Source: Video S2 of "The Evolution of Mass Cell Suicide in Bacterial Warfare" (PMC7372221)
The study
Some E. coli carry plasmids encoding colicins, protein toxins let out when a dedicated lysis protein permeabilizes the producing cell. The authors expose cells to a competitor's DNA-damaging colicin and follow individual cells by time-lapse microscopy, seeking a way to tell different cell fates apart.

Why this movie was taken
It shows the comparison strain, E. coli BZB1011 wild type, which has no colicin plasmid and so has neither colicin nor lysis gene, but carries the reporter pUA66-PcolE2::gfp. Cells lie on an LB agarose pad at 37°C with a 1% dilution of sterile supernatant from a strain producing colicin E8, a DNase. Phase contrast (grey) is overlaid with GFP (green, activity of the colicin E2 promoter, which is controlled by the DNA-damage SOS response) and propidium iodide (magenta, enters cells with a compromised membrane and binds DNA). Single panel, one frame per 5 min, about 7 h, clock in hours:minutes. Scale bar 5 µm.

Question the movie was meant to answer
In cells lacking the colicin plasmid, what happens to promoter activity, division and membrane integrity during exposure to the foreign colicin?

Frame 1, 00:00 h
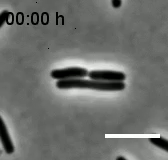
These *E. coli* look intact and recently grown, with the SOS response apparently still off. Two rods about 3 µm long lie end to end and look like sisters from a recent division. Beside them is a cell of about 6 µm with only a slight waist, probably close to dividing itself. All are phase-dark, meaning dense cytoplasm, though the long cell is a little paler than the sisters. Neither GFP nor propidium iodide is visible, so the promoter is silent at this sensitivity and the envelopes exclude the dye.

From other work, E-type nuclease colicins bind the vitamin B12 receptor BtuB and cross the envelope with help from the Tol system (PMC4026351); colicin E8 then cuts DNA. These cells have no colicin plasmid, so they should also lack the immunity protein that would neutralize it. As broken DNA is processed, RecA assembles on single strands and prompts the repressor LexA to cleave itself. That would induce SulA, which blocks FtsZ and halts division while growth can continue. PcolE2 is also freed, but nuclease-colicin promoters fire only after a prolonged delay, later than most repair and division-arrest genes (PMC4482635), so GFP should report SOS late.

The reporter supplies the promoter without colicin or lysis genes. The experiment therefore asks whether DNA damage alone leads to filamentation, reporter expression and eventually membrane failure, without a lysis protein to permeabilize the cell.

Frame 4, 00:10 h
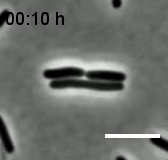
All three cells are still building mass and wall. Each has lengthened by roughly 8-12%: the end-to-end sisters now measure about 3.6-3.7 µm, and the long neighbour about 6.7 µm. Growth of this kind needs working metabolism and turgor held by an intact envelope, which fits the continued exclusion of propidium iodide. At this rate the sisters would need about an hour to double, slower than the 20-30 min usual for *E. coli* in LB at 37°C, but ten minutes cannot separate adjustment to the pad from an early toxin effect.

The long cell has not divided, and its waist has not clearly deepened. SulA could already be blocking FtsZ, but a division that simply isn't due yet looks the same. Its cytoplasm has paled slightly toward both poles while the sisters stay dark, perhaps because it is taking up water faster than it makes mass, though a small change in focus on this one cell would look alike. The missing GFP doesn't settle whether SOS has begun, because this promoter fires late and the protein must still be made, fold and mature.

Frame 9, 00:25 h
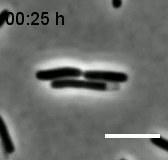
The long cell's cytoplasm has abruptly retracted, probably because the cell lost turgor, while its two neighbours keep growing. It was still lengthening at 00:15, at nearly 7 µm, with slightly paler cytoplasm than before. By 00:20 its cytoplasm had pulled back from one pole and become denser, leaving about 5 µm of dark, blunt-ended protoplast and a pale polar space of roughly 1.2 µm. The outline as a whole also shortened to about 6.2 µm, as expected when a wall stretched by turgor relaxes. Little changed afterwards, so growth stopped at once.

The inner membrane has probably pulled away from the wall, much as in plasmolysis, although lysis of a small polar compartment could look similar. A leak releasing solutes could cause this while leaving most macromolecules inside. No propidium iodide signal is visible, so dye-accessible DNA isn't evident. This cell has no colicin lysis gene, and it showed no GFP beforehand; neither an SOS route nor the toxin is established as the cause. A second cell, of which only the tip reaches the field, loses its dark tip between 00:10 and 00:15; it may have retracted too, but too little of it shows to be sure.

The sisters reach about 4 µm without GFP or a new division.

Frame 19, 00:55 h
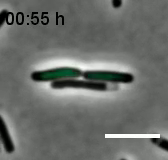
The two surviving sisters have now switched on PcolE2, so an SOS response is probably well under way. GFP is detectable in both at 00:40, absent at 00:35, and brightens from there, staying stronger in the first sister. Their shared onset suggests that both passed the threshold at about the same time and differ in strength; different toxin doses, damage or expression noise could explain that. From other work, the promoters of DNase colicins, E2 included, respond only after a prolonged delay (PMC4482635), and GFP must also mature, so LexA release presumably began well before. GFP looks weaker toward their outer poles, but the overlay can't show whether it is really excluded there.

Both lengthen only from about 4 to 4.5 µm in 30 min, more slowly than before, without dividing again. SulA could be blocking FtsZ, but slowed growth alone would delay division. Propidium iodide remains invisible, so active reporter and an intact barrier coexist.

The collapsed neighbour makes no detectable GFP, as expected if it stopped synthesis. A cell at the field edge opens a pale gap across its cytoplasm by 00:40, probably a similar local retraction.

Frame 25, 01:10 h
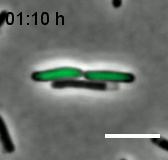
The sisters are still making GFP even though elongation has almost stalled. The signal climbs steeply in both between 00:55 and 01:10, with the first sister still ahead, while the pair together lengthens only about 1-2%. PcolE2 therefore probably remains derepressed. Some of the rise may be maturation of GFP made earlier, and with so little growth a stable GFP is hardly diluted, so brightness reports accumulated protein rather than current promoter rate.

Blocking FtsZ through SulA would stop division but not lengthening, so the stall points to a wider problem. Extensive chromosome damage that limits growth is a plausible guess. These cells are so far arrested short rods rather than long filaments, and neither divides.

GFP now reaches closer to the outer poles, which weakens the idea of true polar exclusion.

Propidium iodide stays undetectable, so both envelopes still seem to hold. The collapsed neighbour is unchanged, without GFP or dye, and shows no recovery.

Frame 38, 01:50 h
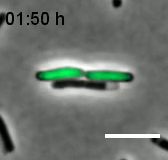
Both sisters have abruptly contracted, probably because they lost some turgor, after 35 minutes in which they accumulated GFP with almost no growth. The reporter pauses between 01:15 and 01:30, then rises again, at nearly constant length through 01:45. Within the next five minutes each sister shortens by about 6% and narrows slightly, as both outer poles draw inward and the pair shrinks from about 9.5 to 8.9 µm. A reversal this fast fits elastic relaxation of the wall, as the collapsed neighbour showed earlier, but milder and without an obvious polar gap.

A leak of ions and small solutes is a plausible cause. Because both sisters shrink in the same interval, a shared osmotic change in the pad is also possible. The collapsed neighbour doesn't step with them, which argues against a simple focus change, though with its turgor probably gone it may be unable to respond to an osmotic one. GFP is retained, which argues against lysis or large pores, and propidium iodide remains undetectable. Water loss should concentrate GFP slightly, so the brighter signal at 01:50 need not all be new synthesis.

Neither sister has divided, and the collapsed neighbour still shows no GFP or recovery.

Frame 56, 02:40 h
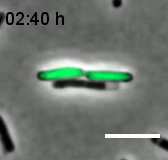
The sisters remain arrested short rods, but GFP still accumulates in both. The rise is gradual, and the second sister narrows the gap, though the first now nears the display's ceiling, so its gain may be understated. The pair has slightly shortened, so there is no growth to dilute a stable protein. Shrinkage of a few percent is too small to explain the brightening by concentration, so continued synthesis or late maturation is likely. If synthesis continues, these cells still have energy and ribosomes to make protein; their block is in growth and division.

The sudden contraction is only partly reversed: the pair rebounds to about 9.1 µm at 01:55, holds near 8.9 until about 02:30, then eases down to about 8.7 µm. A quick drop followed by a slower decline suggests an initial fall in turgor and then gradual solute or water loss.

Neither sister leaks GFP or shows propidium iodide, so sustained promoter activity hasn't led to visible permeabilization here. The collapsed neighbour's cytoplasm also creeps shorter, from about 4.9 to 4.8 µm, and a narrow pale break opens across it at the former waist, perhaps where a division site held the membrane to the wall. Its retracted cytoplasm shows no dye signal, and the faint tint in its polar gap is no stronger than in the bright halo above the sisters, so it isn't evidence of dye.

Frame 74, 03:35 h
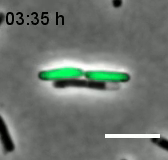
Both sisters are arrested, still slowly contracting, and full of GFP behind an intact barrier. The pair goes from about 8.7 to 8.3 µm, some 4%, mostly between 02:50 and 03:15. A brief lengthening at 03:25 is gone by 03:30, so only the net trend is convincing. It continues the earlier decline and probably reflects gradual loss of solutes and turgor in cells no longer adding wall. The collapsed neighbour's cytoplasm has meanwhile shortened to about 4.7 µm from 5.1 µm just after its collapse. Slow shrinkage in a cell that stopped growing hours ago suggests that part of the sisters' decline is passive, perhaps from a pad that is drying or growing more concentrated.

GFP no longer climbs visibly in either sister. Promoter activity may be falling as energy or intact template DNA runs out, but the signal sits near the display ceiling, so continued synthesis could be hidden. Because stable GFP persists without dilution, brightness now says little about whether SOS is still on.

The sisters keep their GFP and show no propidium iodide almost three hours after reporter onset, so strong PcolE2 activity alone has not opened the envelope here. The collapsed neighbour also shows no convincing dye signal and no recovery.

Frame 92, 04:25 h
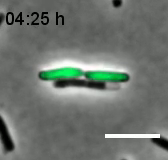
Both sisters have essentially stopped changing: they remain arrested short rods that neither grow nor divide, yet still confine their GFP. The pair stays at 8.2-8.3 µm for 50 minutes, so the slow contraction has levelled off. Probably the wall has relaxed to a new osmotic balance.

GFP looks slightly weaker at 04:25, but a similar dip at 04:00 recovered, so this is not yet convincing loss. Reporter gain has ended or is hidden by the display ceiling. Retained GFP shows that the envelope still holds proteins, and absent propidium iodide signal means no detectable dye entry; neither proves the cells are viable or still running SOS.

The cell at the field edge behaves differently. The pale gap that crossed its cytoplasm for about three hours fills in during this interval and is phase-dark again by 04:25. If the same part of the cell is in view, local retraction can reverse, which would need cytoplasm and inner membrane intact enough to re-expand against the wall. The collapsed neighbour shows no such recovery: it keeps its retracted cytoplasm and the narrow pale break at its former waist, without a clear dye signal.

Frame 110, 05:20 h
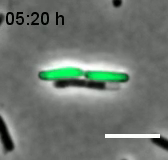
Both sisters remain arrested with their envelopes closed to protein loss and to dye. Over these 55 minutes neither grows or divides, and the pair stays at about 8.2 µm, so the earlier contraction has ended and the cells have probably settled at a new osmotic balance.

GFP is back to its former level by 04:35-04:45 and then holds near the display ceiling, so the weaker signal at 04:25 was a fluctuation, perhaps of focus, and not leakage. Lost GFP would not be expected to return this quickly in cells this inactive. The plateau can't tell ongoing synthesis from stable, undiluted protein.

More than four and a half hours after reporter onset, propidium iodide is still undetectable in both. Strong PcolE2 activity and prolonged arrest have therefore not led to permeabilization in these cells, which fits the absence of a lysis gene but doesn't prove that as the reason.

The collapsed neighbour keeps its retracted cytoplasm and still shows no convincing dye signal.

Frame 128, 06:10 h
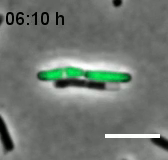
The first sister's cytoplasm has split near midcell, ending its long stable phase. A notch in the GFP appears at 05:35 on the side facing the collapsed neighbour. By 05:40-05:45 a pale, GFP-poor gap about 0.4 µm wide crosses most of the cell, and it persists to 06:10. The inner membrane has probably pulled away from the wall there, forming a bay of fluid in the periplasm, perhaps at an old division site where membrane and wall are joined differently. A late division is possible, but there is no clear progressive constriction or separation of two daughters. Both halves keep GFP, so this was not lysis.

As the gap opens, both sisters briefly lengthen. The pair goes from about 8.2 to 9.1 µm at 05:40, with both outer poles moving outward, and is back near 8.3 by 05:50; a second, similar pulse comes at 06:05. The collapsed neighbour's length doesn't change. Growth cannot reverse this fast, so these are probably short swellings as water enters cells that can still respond osmotically, although a tilt or focus shift at the outer poles isn't excluded. A swelling strong enough to stretch the wall could also have helped tear the membrane from it.

The first sister ends this interval with less GFP relative to the second, partly because the gap is empty; the second shows no net loss and stays continuous. Propidium iodide is still not visible in either. The neighbour's polar space has grown paler, so less material remains in it.

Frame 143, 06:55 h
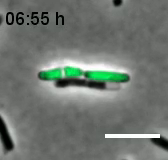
The first sister's cytoplasm stays split, and the break has sharpened instead of healing: by 06:40-06:55 the GFP-poor gap is cleaner-edged and spans almost the full width. The halves neither grow nor move apart, so retraction of the inner membrane, or a stalled septum, fits better than a productive division.

Both compartments keep most of their GFP. Brightness fluctuates in the two sisters together, so it can't be read frame by frame, but their ratio can: the first sister held about 20% more total GFP than the second until 05:35, and the two are now level. The emptied gap accounts for part of that drop. Some GFP may also have leaked from the first sister or redistributed, but its plateau was near the display ceiling, so the size of any leak is uncertain. The pair holds at about 8.3 µm, without another swelling or regrowth.

In the second sister, GFP weakens along one side near its outer pole from 06:40 onward, perhaps an early local retraction there, though no pale gap has opened.

Propidium iodide remains undetectable in both sisters more than six hours after reporter onset. In these two cells, strong PcolE2 activity accompanies lasting arrest without visible permeabilization, consistent with the lack of a lysis gene. The neighbour that collapsed without GFP also shows no convincing dye signal, so dye exclusion doesn't establish viability.

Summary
Imported colicin E8 should cut the chromosome; RecA-triggered LexA cleavage would then free PcolE2, which fires late in SOS (PMC4482635), and make GFP. At 00:00 two sister rods and a longer neighbour were intact and GFP-negative. All lengthened until the neighbour abruptly collapsed (00:15-00:20): its cytoplasm retracted from one pole, probably through turgor loss, and it never made visible GFP or recovered. Both sisters switched on the reporter by 00:40, reached about 4.5 µm each by 00:55, then nearly stopped elongating. GFP kept accumulating until about 02:40, so they could probably still make protein while growth and division were blocked. The pair contracted suddenly by about 6% at 01:45-01:50, then slowly, from about 9.5 µm to 8.2-8.3 µm by 04:25, with GFP near the display ceiling. From 05:35 the first sister's cytoplasm split near midcell, as both sisters briefly lengthened by about 10% and shrank back (05:40, again at 06:05). GFP stayed in both halves. Neither sister completed a division or showed detectable propidium iodide by 06:55.

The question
Partly. In both sisters promoter activity rises (00:40-02:40) and division stops, leaving short arrested rods. Their membranes hold most GFP and exclude dye for more than six hours after reporter onset (00:55, 02:40, 04:25, 06:55), so strong PcolE2 activity did not lead to visible permeabilization here. The dye does work in this assay: in the paper's companion movies of the colicin E2 strain, a bright reporter cell loses its GFP and becomes strongly dye-positive within about ten minutes. A wider field of the present strain and exposure shows that these two cells are not the only outcome. There many cells filament, and at least one bright cell loses its GFP within ten minutes (02:15-02:25) and then takes up faint dye, so late envelope failure can occur without a lysis gene, though it is uncommon. The collapsed neighbour lost turgor or integrity of some kind without GFP or convincing dye. With only two responding cells and no toxin-free control, this movie can't show that the missing lysis gene keeps membranes closed, that colicin E8 causes the arrest, or whether the sisters are alive.

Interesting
First, cytoplasmic retraction takes several forms: an irreversible polar collapse (00:20), a midcell split (05:35) and a gap in an edge cell that opens at 00:40 and fills in by 04:25. Similar pale gaps appear in reporter-positive cells of the wider field. Retraction may therefore be a common, sometimes reversible, result of this exposure. Confidence is moderate, because the edge cell is only partly in view. Labelled inner membrane and periplasm, with toxin-free supernatant as control, would test it.

Second, the sisters stall and shorten by about 12% instead of filamenting. The shape change is clear, but its cause is not. SulA alone should block only division, so chromosome loss or falling turgor may contribute, and the collapsed neighbour's cytoplasm shrinks by a similar 10%, which suggests a passive or pad-wide part. A sulA mutant, DNA staining, a membrane-potential dye and osmotic shocks would separate these.

Third, the brief lengthening as the midcell split opens may be osmotic swelling that pulled membrane from wall; a tilt or focus shift is possible. The split itself could be retraction at an old division site or a stalled septum. Faster imaging in several focal planes, labelled FtsZ, and photobleaching one half would distinguish them.

